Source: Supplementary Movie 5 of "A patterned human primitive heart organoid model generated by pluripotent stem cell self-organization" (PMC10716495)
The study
The authors grow self-organizing heart organoids from human pluripotent stem cells (iPSC line L1 unless stated otherwise). From day 20 to day 30 they keep them in one of four media (control, MM, EMM1, EMM2/1) and compare structure, metabolism and electrical function.

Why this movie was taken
It is the control example in a set of four live calcium recordings, one per medium. The organoid is at day 30, kept in the base medium RPMI/B27 with no added maturation factors. It is loaded with Fluo-4, a membrane-permeable dye that is brighter when cell calcium is higher. Single panel, 100X magnification. The colours (dark purple to orange-yellow) appear to be a display scale for dye intensity; the paper gives no key. No clock or scale bar is printed, and frame interval and duration are not stated. The file has 1000 frames. No structures are labelled.

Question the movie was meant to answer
Does the calcium signal in individual cells of a control organoid change over time, and if so, how large, how often and how regular are the changes, and does the tissue move?

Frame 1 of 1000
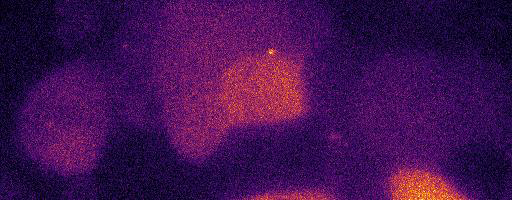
These are cells of a day-30 human heart organoid, a self-organized tissue in which cardiomyocytes are expected to lie among non-muscle cardiac cells; nothing here labels which is which. In a working cardiomyocyte, an action potential opens L-type calcium channels, and the entering calcium triggers further release from the sarcoplasmic reticulum through ryanodine receptors. Calcium then binds troponin and starts contraction, until SERCA and the sodium-calcium exchanger clear it and the cell relaxes. In other work, stem-cell-derived cardiomyocytes often have sparse T-tubules and immature stores, which tends to slow their transients. Fluo-4 reports this cycle as a rise and fall in brightness, so the recording asks how large, frequent and regular the cycle is without added maturation factors, and whether the tissue moves with it.

At this instant a compact central cell and two cells cut off at the lower edge give strong Fluo-4 signal, while the rounded cell to the left and the broad, blurred neighbours are dimmer. That could mean different calcium levels, but Fluo-4 brightness also depends on dye loading, cell thickness and focal depth. One frame therefore cannot say whether any cell is resting or mid-transient; each needs comparison with its own later signal.

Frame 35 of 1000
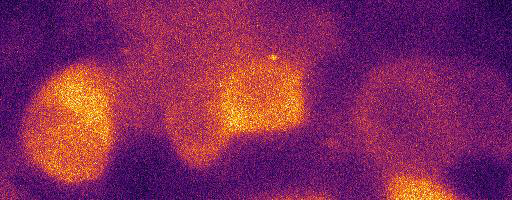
Several cells fire a calcium transient almost together. The left cell, the central cell and the broad cells above and to the right all brighten between frames 31 and 35, after a slow dimming. The frame 1 signal was therefore probably the tail of an earlier transient, with SERCA and the sodium-calcium exchanger clearing calcium. A fast rise after slow decay fits L-type entry triggering ryanodine-receptor release. The shared timing suggests excitation spreading through gap junctions, though these frames do not resolve which cell led. Just before the beat, small patches brighten alone, one between the left and broad cells at frame 25 and one at the right-hand cell's upper edge at 29 to 31, probably local ryanodine-receptor release.

The left cell changes most, from dim to among the brightest, so its low starting signal was not poor loading. Its upper right part is brightest, perhaps from uneven release or cell thickness. The tissue also begins to shift, mostly downward, with the rise, as expected if contraction is pulling on it; the brightening far exceeds what that shift could produce. The bright lower-right cell gains a little signal too, but no more than the haze around it, so it may be passively dragged non-muscle or a cell with persistently high calcium.

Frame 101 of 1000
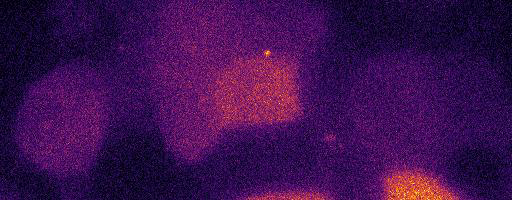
The cells finish the transient and relax. The central cell and its broad neighbours brighten further to about frames 41 to 43, when the whole tissue is also pulled furthest sideways, then most of their calcium signal is lost by frame 57 and the tissue recoils. A slow decline follows to frame 101, with no second beat. SERCA and the sodium-calcium exchanger probably drive this fast-then-slow clearance, letting calcium leave troponin. Late in this diastole a small spot between the left and broad cells brightens at 89 to 91, and a patch at the broad cell's upper margin at 95 to 101. These are probably local ryanodine-receptor releases that fail to spread.

The left cell is not uniform: its upper part leads at frame 35, a second bright region appears below as the transient peaks, and that lower part fades last. This weakens the thickness explanation and suggests delayed release or slower clearance there, although two overlapping cells or a focus shift remain possible.

The central cell settles brighter than the left, from higher resting calcium or more dye. The lower-right cell moves with its neighbours and stays bright as they dim, though it also loses about a fifth of its signal, so whether it cycles calcium is open.

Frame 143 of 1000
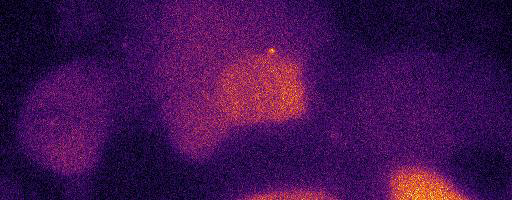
The cells fire a second transient together, and the tissue contracts again. All the cycling cells jump between frames 101 and 108, about 70 frames after the previous upstroke. With the same cells recruited each time, this looks like a coupled, repeating beat, although one interval cannot establish regularity. The tissue is pulled sideways and slightly down through frames 108 to 115, then recoils as calcium falls steeply by frame 122 and slowly thereafter.

The left cell is already losing signal at frame 115 while the central cell stays near peak, so neighbours triggered together clear calcium at different rates, perhaps through differing SERCA activity. The left cell's upper part is again brightest early and its lower part fades last, which favours a stable local difference in calcium handling or two overlapping cells.

The lower-right cell again gains signal with the beat, but so does the haze around it. It may have a small transient, or out-of-focus light from its neighbours may account for the rise.

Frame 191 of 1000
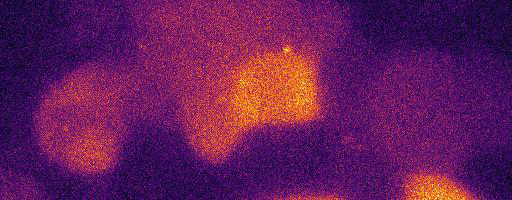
The coupled cells finish clearing calcium by about frame 159, then the left cell releases calcium locally before the third beat. A patch at its upper pole brightens at 161 to 163, a second in its lower right at 163, and the lower patch spreads across the lower region by 167 while the central cell stays at rest. Both fade by 171, and the right-hand cell's upper edge shows a weaker patch. Spontaneous ryanodine-receptor opening in refilled stores could do this; such local sparks are known in stem-cell-derived cardiomyocytes (PMC3567046). The release does not start a beat by itself: it is fading before all cells jump together between 171 and 173, on the same interval of about 70 frames. That supports a fairly regular rhythm, from pacemaking in the tissue, though where it starts is unknown.

Calcium leads movement: the cells are bright at frame 175 with only about a fifth of the sideways pull, then pulled far sideways and down at frame 183 and recoiling by 191. That order fits calcium binding troponin before force develops, and argues against motion causing the signal.

The left cell again brightens first in its upper part during the beat and keeps signal longest below, while the central cell peaks later and stays bright at 191. These are stable local differences, although overlapping cells remain possible.

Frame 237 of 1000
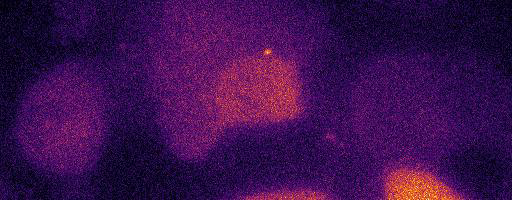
The cells clear the third transient and return to diastole, again without an obvious extra beat. The central cell and its broad neighbours lose most of their signal by frame 206, then dim slowly. That repeats the fast-then-slow clearance, probably by SERCA and the sodium-calcium exchanger. Relaxation matches it: most sideways recoil is over by frame 199, then the tissue creeps back as the remaining calcium falls, as expected when troponin releases calcium and the stretched tissue springs back.

The left cell's lower part still outshines its upper part at frames 199 and 206, but the cell is nearly uniform by 222 to 229. Its regional difference therefore belongs to the transient rather than to fixed dye loading or thickness. The lower-right cell stays bright throughout, so high resting calcium or heavy dye loading remains likely.

At frame 237 a patch in the middle of the left cell brightens by about a quarter while its upper pole and the central cell stay at rest. The rise is local, so it is more likely spontaneous calcium release inside this cell than the start of the shared beat.

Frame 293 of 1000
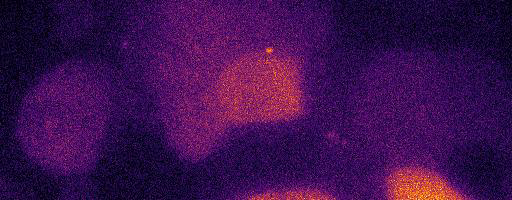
The left cell's local release grows before the fourth beat: it spreads from the cell's middle through its lower half between frames 237 and 241, while the upper pole and the central cell stay near rest. All the coupled cells then fire together at about 243, roughly 70 frames after the last upstroke, so this release does not advance the rhythm. The lower half, having just released, peaks about a tenth below its earlier beats, as expected if its store or ryanodine receptors had not fully recovered.

The left cell peaks near frame 249 and the central cell near 251 to 253, when the tissue is pulled furthest sideways. Both the steep calcium loss and most of the recoil follow by frame 265, as expected when clearance lets troponin release calcium. No extra beat follows by 293.

At frame 246 the broad right-hand cell brightens as a ring around a dimmer centre, which has largely filled in by 256. In the left cell, the lower region that lags and fades last is rounded. Both could be nuclei: in other cardiomyocytes, nuclear calcium rises late and decays more slowly than cytosolic calcium (PMC10705675). No nuclear marker confirms it. Calcium entering from the cell edge with few T-tubules, or overlapping cells, remains possible.

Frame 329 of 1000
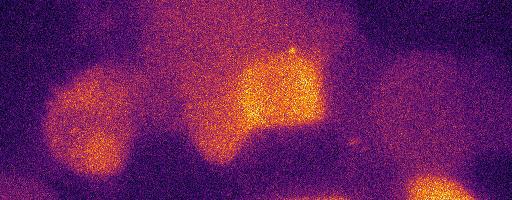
The coupled cells fire a fifth transient. Calcium drifts down to its lowest level by frame 311, then all cycling cells are bright by 317. A small spot between the left and broad cells brightens briefly at 303 to 305, where one appeared earlier, but the beat follows only later and no shared slow rise comes first, so nothing here shows a local pacemaker. The five upstrokes average about 70 frames apart, and each interval fits that value within sampling, a steady rhythm without added maturation factors.

The left cell is bright at 317 but has lost much of its signal by 329, while the central cell peaks near 323 and stays brighter, so its slower clearance repeats. At peak pull near 323, the left cell moves farther sideways than the central cell, and the lower-right cell least. The cells therefore draw closer together, suggesting the tissue shortens here instead of being dragged as one block.

The broad right-hand cell again brightens as a ring, supporting the nuclear explanation. In the left cell, the rounded lower region is already bright at 317, so its slow decay is clearer than its late rise.

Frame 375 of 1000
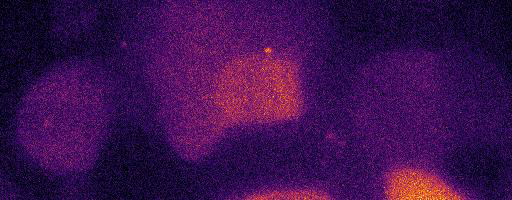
The coupled cells clear the fifth transient and rest in diastole, still without an extra beat at frame 375; at about 70 frames per cycle, the next is only just coming due. The central cell loses most of its transient signal by frame 344 and then dims more slowly. This two-phase fall fits fast uptake by SERCA, then slower extrusion as cytosolic calcium nears rest, though Fluo-4's own calcium buffering can lengthen the tail. Late in diastole, at 363 and again at 373 to 375, a patch at the right-hand cell's upper edge brightens by about a fifth, probably local ryanodine-receptor release that does not spread.

The left cell's rounded lower region stays brighter through 344 and blends in by about 360, as expected if calcium leaves a nucleus slowly by diffusing back to the cytosol. An overlapping cell could still do this.

Relaxation does not follow a straight path. By 337 the tissue has sprung most of the way back sideways and slightly past its resting height, then settles downward by about 352 while sideways creep continues. Elastic recoil, with regions relaxing at different times, probably explains this.

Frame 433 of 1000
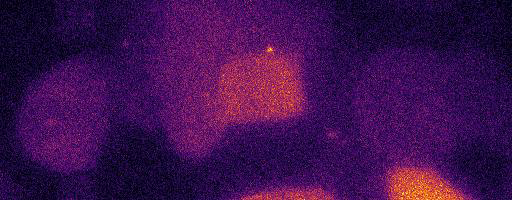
The coupled cells fire a sixth transient and return to diastole with no extra beat. The upstroke, between frames 375 and 385, keeps the mean interval near 70 frames. All the cycling cells are recruited again at similar brightness, so calcium release shows no obvious rundown from store depletion or dye bleaching.

The tissue has covered only about a fifth of its sideways travel at frame 385 but is pulled far by 394, with the left cell travelling farther than the central cell and the right-hand cells least. Local shortening therefore repeats. By 404 most calcium is cleared and the tissue has recoiled slightly above its resting height, then it settles, so this looped path is a consistent feature of relaxation. Near the end of diastole, at 429 to 433, the spot between the left and broad cells brightens again, a recurring site of probable local release.

The left cell's rounded lower region is dimmer than its surroundings at 385, catches up by 394, and outlasts them through 414. It now shows both the late rise and the slow fall expected of a nucleus, alongside the right-hand cell's ring filling in, though an overlapping cell remains possible.

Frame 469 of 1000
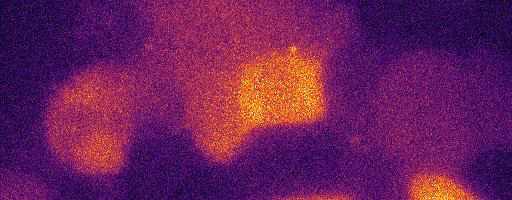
The coupled cells finish diastole and fire a seventh transient, and by frame 469 they are partway through relaxing. Calcium drifts down to frame 451 with no spontaneous local release visible, and all the cycling cells are bright by 457. Seven upstrokes still average about 70 frames apart, so the rhythm shows no progressive speeding or slowing.

At 457 the tissue is already well displaced, so this view probably falls later after the upstroke than in some earlier beats. Pull is greatest near 463, again largest in the left cell and smallest in the lower-right cell. The left cell has dimmed by then while the central cell stays near peak, repeating its slower clearance.

The left cell's lower region again outlasts the rest at 469. The central cell's middle is also dimmer than its edges from 457, but it has not clearly filled in by 469. If that is a nucleus, calcium equilibrates more slowly there; uneven release or cell thickness could also explain it.

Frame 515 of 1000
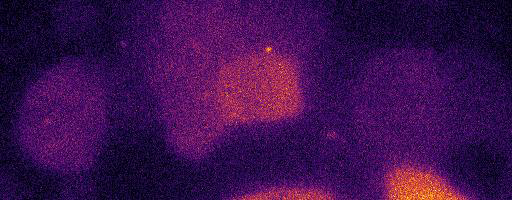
The coupled cells clear the seventh transient and return to diastole, with no extra beat by frame 515, just before the next is due. Signal falls steeply until about frame 484, then more slowly, repeating the two-phase clearance. Diastole is not silent: a patch at the near edge of the right-hand cell brightens by about a fifth at 499 to 507 and fades, probably local ryanodine-receptor release that does not recruit the cell.

The left cell's rounded lower region outlasts the rest at 477 and blends in by about 492 to 500, again as a nucleus would. The central cell's right side stays slightly brighter even at rest, from thickness or dye. Its middle shows no obvious excess over the edges by eye, so a nucleus there is less clear, but that resting difference could hide a small one.

The left cell, which cleared calcium earlier, has sprung most of the way back by 477, the central cell somewhat less and the lower-right cell about half. The cells therefore move apart before the slower ones catch up, supporting regions relaxing at different times, although passive stiffness could contribute.

A bright speck at the central cell's upper border persists while the cell dims, so it is probably trapped dye, not local calcium release.

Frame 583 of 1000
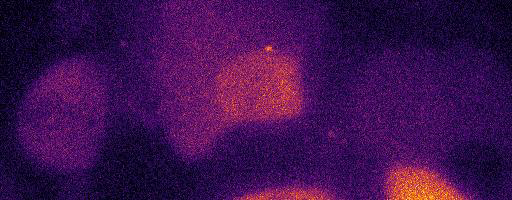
The left cell releases calcium locally both before and after an eighth shared transient. At frames 517 to 521 its upper pole nearly doubles in signal while its lower part and the central cell stay at rest. All the cycling cells then fire at about 523, keeping the mean interval near 70 frames. The upper part peaks slightly below the previous beat, which could mean its store or ryanodine receptors had not fully recovered. At 577 to 581 the same pole brightens again by a similar amount, spreads a short way and is fading by 583 without recruiting the central cell. A repeated site suggests a cluster of ryanodine receptors prone to spontaneous opening; repetitive sparks from one site are reported in stem-cell-derived cardiomyocytes (PMC3567046). A spot between the left and broad cells brightens at 581 too.

Force follows calcium: cells already bright at 526 are pulled much farther within a few frames, the left cell most, then mostly recoil by 549 as calcium clears. The tissue shows no extra beat by 583.

The central cell's middle is dimmer than its rim at 526 and has largely filled in by 538, like the broad right-hand cell's ring. Nuclei could do this, as could calcium entering first at the cell edge. The left cell's rounded lower region outlasts the rest through 549 and faintly 560.

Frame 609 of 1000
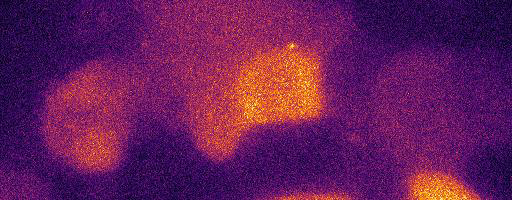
The left cell's local release dies away by about frame 589, then the coupled cells fire a ninth transient, and this denser view shows calcium leading force. The central cell is at its minimum by 587 to 589, while the left cell's upper part still holds a faint remnant. By 592 to 593 all the cycling cells are brighter but the tissue has hardly moved, as expected while calcium binds troponin before crossbridges build tension. Signal peaks around 599 to 601, so release takes roughly a tenth of the cycle. The mean interval stays near 70 frames, so the local release neither triggers the beat early nor delays it.

The central cell's downward pull runs ahead of its sideways pull, whereas the left cell moves in both directions together until about 601. By 609 height is back near rest while almost half the sideways pull remains. Contraction therefore loops, probably because regions pulling in different directions are out of phase.

The left cell's lower region lags at 593 and outlasts the rest at 609. The right-hand and central cells both start with middles dimmer than their rims, and the difference fades through and after the peak. Slow entry into nuclei or edge-first calcium spread would both fit.

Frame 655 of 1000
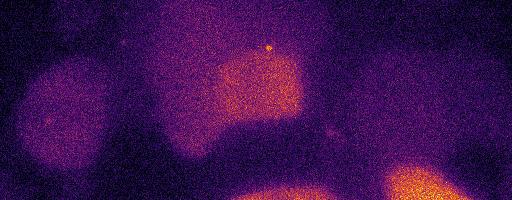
The coupled cells finish clearing the ninth transient and rest in diastole with no extra beat by frame 655, shortly before the next is due. Most of the calcium signal in the left and central cells is gone by frames 617 to 624, followed by a slow decline, so the two-phase clearance repeats. At 633 to 641 a patch along the right-hand cell's upper edge brightens by about a fifth and fades, probably local ryanodine-receptor release, while the left and central cells stay quiet. Stores therefore mostly hold their calcium between beats, but leak at restricted sites.

The left cell's rounded lower region outlasts the rest at 617 and faintly at 624, then blends in by 632, again as a nucleus would. The central cell's dim middle has evened out by 617, but its right side stays slightly brighter to 655; that fixed difference probably reflects thickness or dye.

By 617 the left cell has sprung back most of the way, the central cell somewhat less and the lower-right cell about half. Sideways creep continues after height settles near 640. This staggered recoil probably combines the left cell's earlier calcium clearance with viscous drag from slower neighbouring tissue.

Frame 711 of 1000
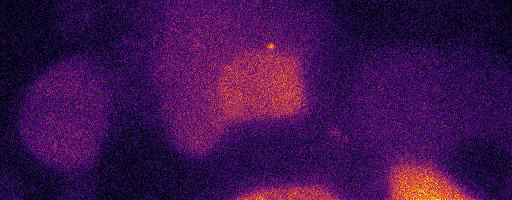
The coupled cells fire a tenth transient and return to diastole with no extra beat by frame 711. The upstroke, between frames 655 and 664, again gives a mean interval near 70 frames, so pacing is steady. The transients in the left, central and broad cells are now roughly a tenth smaller than in the first beat, while resting signal has not fallen. Slightly weaker release is possible, but a slow focus change or some dye loss cannot be excluded.

The blurred field around and between the sharp cells also glows at 664 and darkens by 683. Out-of-focus cells probably share the beat, so excitation likely reaches beyond this thin plane, although scattered light from the bright cells adds to the glow.

At 664 the cells have barely begun to move; by 674 they are pulled far, the left cell most and the lower-right cell least, fitting the usual delay between calcium binding and force. By 683 most calcium and displacement are gone, and the tissue sits above its resting height before settling.

The left cell's rounded lower region again lags at 664 and outlasts the rest through 692, while the right-hand ring fills by 674, consistent with slow nuclear exchange.

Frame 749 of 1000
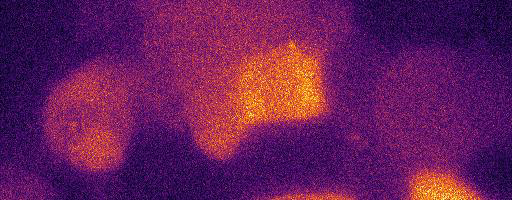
The coupled cells complete diastole and fire an eleventh transient, and by frame 749 they are partway through relaxing. The resting signal stays low through 730, with nothing spreading across the left or central cell, and all the cycling cells are bright by 736. The first and eleventh upstrokes span ten cycles in about 700 frames, so the mean interval is close to 70 and the pacing has not drifted.

The central cell's downward pull runs ahead of its sideways pull around 736, whereas the left cell moves in both directions together; both are pulled furthest by about 743. At 749 height is back near rest while about half the sideways shift remains, so the looped contraction repeats, probably from regions pulling out of phase.

By 749 the left cell has lost most of its transient, while the slower-clearing central cell stays bright. The left cell's rounded lower region again outlasts the rest, and the right-hand ring has filled by 743, as nuclei would. The central cell's middle stays dimmer through 749, but its right side is brighter even at rest, so thickness or uneven dye adds to whatever a nucleus contributes there.

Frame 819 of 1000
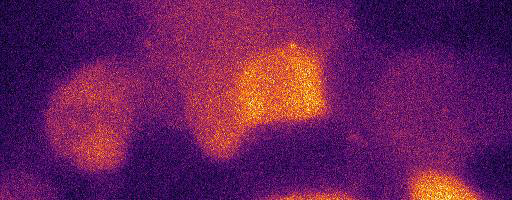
The coupled cells clear the eleventh transient, rest without an extra beat, and fire a twelfth between frames 796 and 807. Frame 819 nearly repeats 749 in cell position and in the left and central cells' brightness. One cycle is therefore about 70 frames by phase as well as by upstroke timing, so pacing, calcium clearance and mechanical recoil repeat closely from beat to beat.

By 761 most calcium is gone and the tissue has risen slightly above its resting height, then it settles by 772. In diastole, a faint speck in the left cell persists from 772 to 796 and moves with the cell, so it is more likely trapped dye than a brief spontaneous release. The lower part of the same cell does brighten faintly at 783 to 789 and fade before the beat, which fits a weak local release.

At 807 the left cell is bright throughout. By 819 only the rounded lower region stays bright, as a slowly clearing nucleus would. The left and central cells have recoiled about halfway by then, but the lower-right cell hardly has. That lag fits passive drag through compliant tissue, although slower relaxation nearby could also cause it.

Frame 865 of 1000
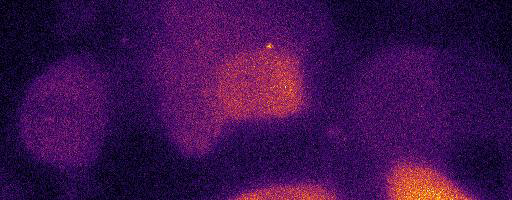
The coupled cells clear the twelfth transient and remain in diastole through frame 865, just before the next beat is due, with no extra beat. A patch at the right-hand cell's upper edge brightens by about a third at 857 to 863 and fades, probably local ryanodine-receptor release, while the left cell stays quiet. Most of the calcium signal in the left cell and its broad neighbour is gone by frame 834, and the central cell dims steeply to 827 and then slowly, so the fast-then-slow clearance holds into this late beat.

The left cell has recoiled about nine tenths of the way by 827, the central cell about four fifths and the lower-right cell about half. The left and central cells therefore separate slightly beyond their resting spacing, then draw closer as the slower side catches up. Tissue between them is probably stretched briefly by uneven relaxation. Sideways creep continues to 865 alongside the last slow fall in calcium, so viscous drag and lingering active tension cannot be separated.

The left cell's rounded lower region outlasts the rest at 827 and faintly at 834, then blends in by 842, consistent with slow nuclear clearance. The central cell's brighter right side persists, favouring thickness or dye.

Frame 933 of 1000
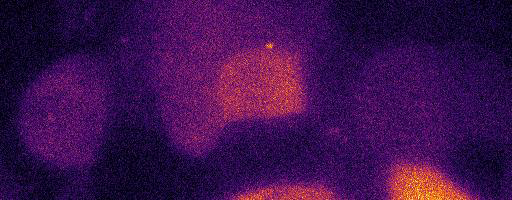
The coupled cells fire a thirteenth transient and return to diastole with no extra beat by frame 933. The upstroke falls between frames 865 and 876, so twelve cycles still average about 70 frames. Resting signal at 933 is close to that at 865, which suggests each beat's calcium is cleared before the next, without visible diastolic accumulation.

At 876 the tissue is already pulled far sideways and down. By 888 the left and central cells have recoiled roughly halfway while the lower-right cell has hardly moved, so its lag repeats. Tissue height overshoots around 899 and settles.

At 876 the central and right-hand cells have dim middles, largely filled by 888. The left cell's rounded lower region outlasts the rest at 888 and 899, again as a slowly exchanging nucleus might. A blurred glow at the lower left edge also rises and fades, probably another cell sharing the beat.

The central cell's right side is still brighter than its middle at 933, so that resting difference is stable, probably thickness or dye.

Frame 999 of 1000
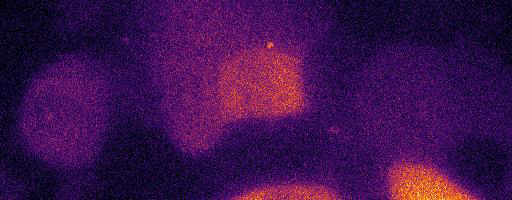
The coupled cells fire a fourteenth transient, contract and return to diastole, and the recording ends at frame 999 with no extra beat. The upstroke falls between frames 933 and 944, so thirteen cycles average 69 to 70 frames. Stable pacing and full recruitment show that this control tissue sustains regular excitation and release, though without a frame interval the rate in beats per minute is unknown.

At 944 the cells are already bright but have moved only about half as far as at 955, when the left cell has begun to dim. Force thus again trails calcium. By 966 most calcium is cleared and the left cell has recoiled furthest, while the lower-right cell is only halfway back, as expected of uneven relaxation or viscous drag.

The left cell's rounded lower region again lags at 944 and outlasts the rest at 966, consistent with a nucleus. The central cell's middle stays dim through 955, leaving its cause open. The lower-right cell remains bright throughout, so its own cycling is still unproven.

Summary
Coupled heart cells in this organoid run a repeating cycle of calcium release, contraction and relaxation. An action potential probably admits calcium through L-type channels, which triggers release from the sarcoplasmic reticulum. Troponin binding then develops force, until SERCA and the sodium-calcium exchanger clear the calcium. The molecules are inferred; the movie shows Fluo-4 signal and movement.

The cells fired fourteen transients together, the first between frames 31 and 35 and the last between 933 and 944. Signal rose within about 10 frames, mostly fell within the next 20 to 30, then declined slowly. Movement trailed calcium: at 593 the cells were brighter but hardly displaced. The left cell moved farthest; the lower-right cell moved least and recoiled last. Gap junctions probably spread excitation, but no leading cell was resolved. I saw no extra beat. Between beats, however, small regions released calcium on their own, most strongly in the left cell (161 to 169, 237 to 241, 517 to 521, 577 to 587), without shifting the rhythm. Resting tissue position rose slowly through the whole recording, from drift or slow tissue change.

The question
Largely answered for timing and movement, partly for size. Calcium signal clearly changes in individual cells. On the display scale the left cell rises to over three times its resting signal and the central cell to about twice. Without calibration these are not true amplitudes. Transients shrink by roughly a tenth over the fourteen beats while resting signal does not fall; weaker release, focus drift or dye loss could each contribute. Beats recur every 69.9 frames with a spread of only 0.3 frames, near the sampling limit, and none is missed or added. The sister recordings from the other three media are less regular (interval spread about 2, 8 and 10 percent, against 0.4 percent here), but with one organoid each this says nothing about the media. Beats per minute cannot be given without a frame interval. The tissue clearly moves with each beat. Cycling in the lower-right cell is unproven: its signal rises with each beat, at first no more than the surrounding haze.

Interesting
First, calcium escapes locally late in diastole. The left cell's upper pole nearly doubles in signal at 519 and 579, and its lower half brightens at 163 to 169 and 237 to 241, while the central cell stays quiet. Weaker patches recur at the right-hand cell's upper edge (31, 167, 373, 637, 859) and between the left and broad cells (25, 89, 303, 431, 581). That the signals are local and real is near certain; that they are ryanodine-receptor release is probable. Stem-cell-derived cardiomyocytes show repetitive sparks from fixed sites (PMC3567046). The left cell's lower half peaked lower right after its 237 to 241 release, as partial store depletion or refractoriness would predict. Fast line scans with a ryanodine-receptor blocker or low-dose caffeine would test this.

Second, the left cell's rounded lower region brightens late in nearly every beat and stays bright longest (385, 469, 944, 966), and the middles of the right-hand and central cells also rise late and fall late relative to their rims. These could be nuclei, where calcium rises late and decays slowly in adult cardiomyocytes (PMC10705675). Calcium spreading inward from the edge of cells with few T-tubules (PMC3567046) could explain the late rise, and an overlapping cell the left region. A live nuclear dye with confocal sectioning would test this.

Third, the central cell clears calcium more slowly than the left cell from a shared beat (115, 329, 463). The difference is repeatable, but its cause is uncertain: SERCA activity, cell type, maturity or dye buffering. Staining the same cells for SERCA2a and chamber markers would help.

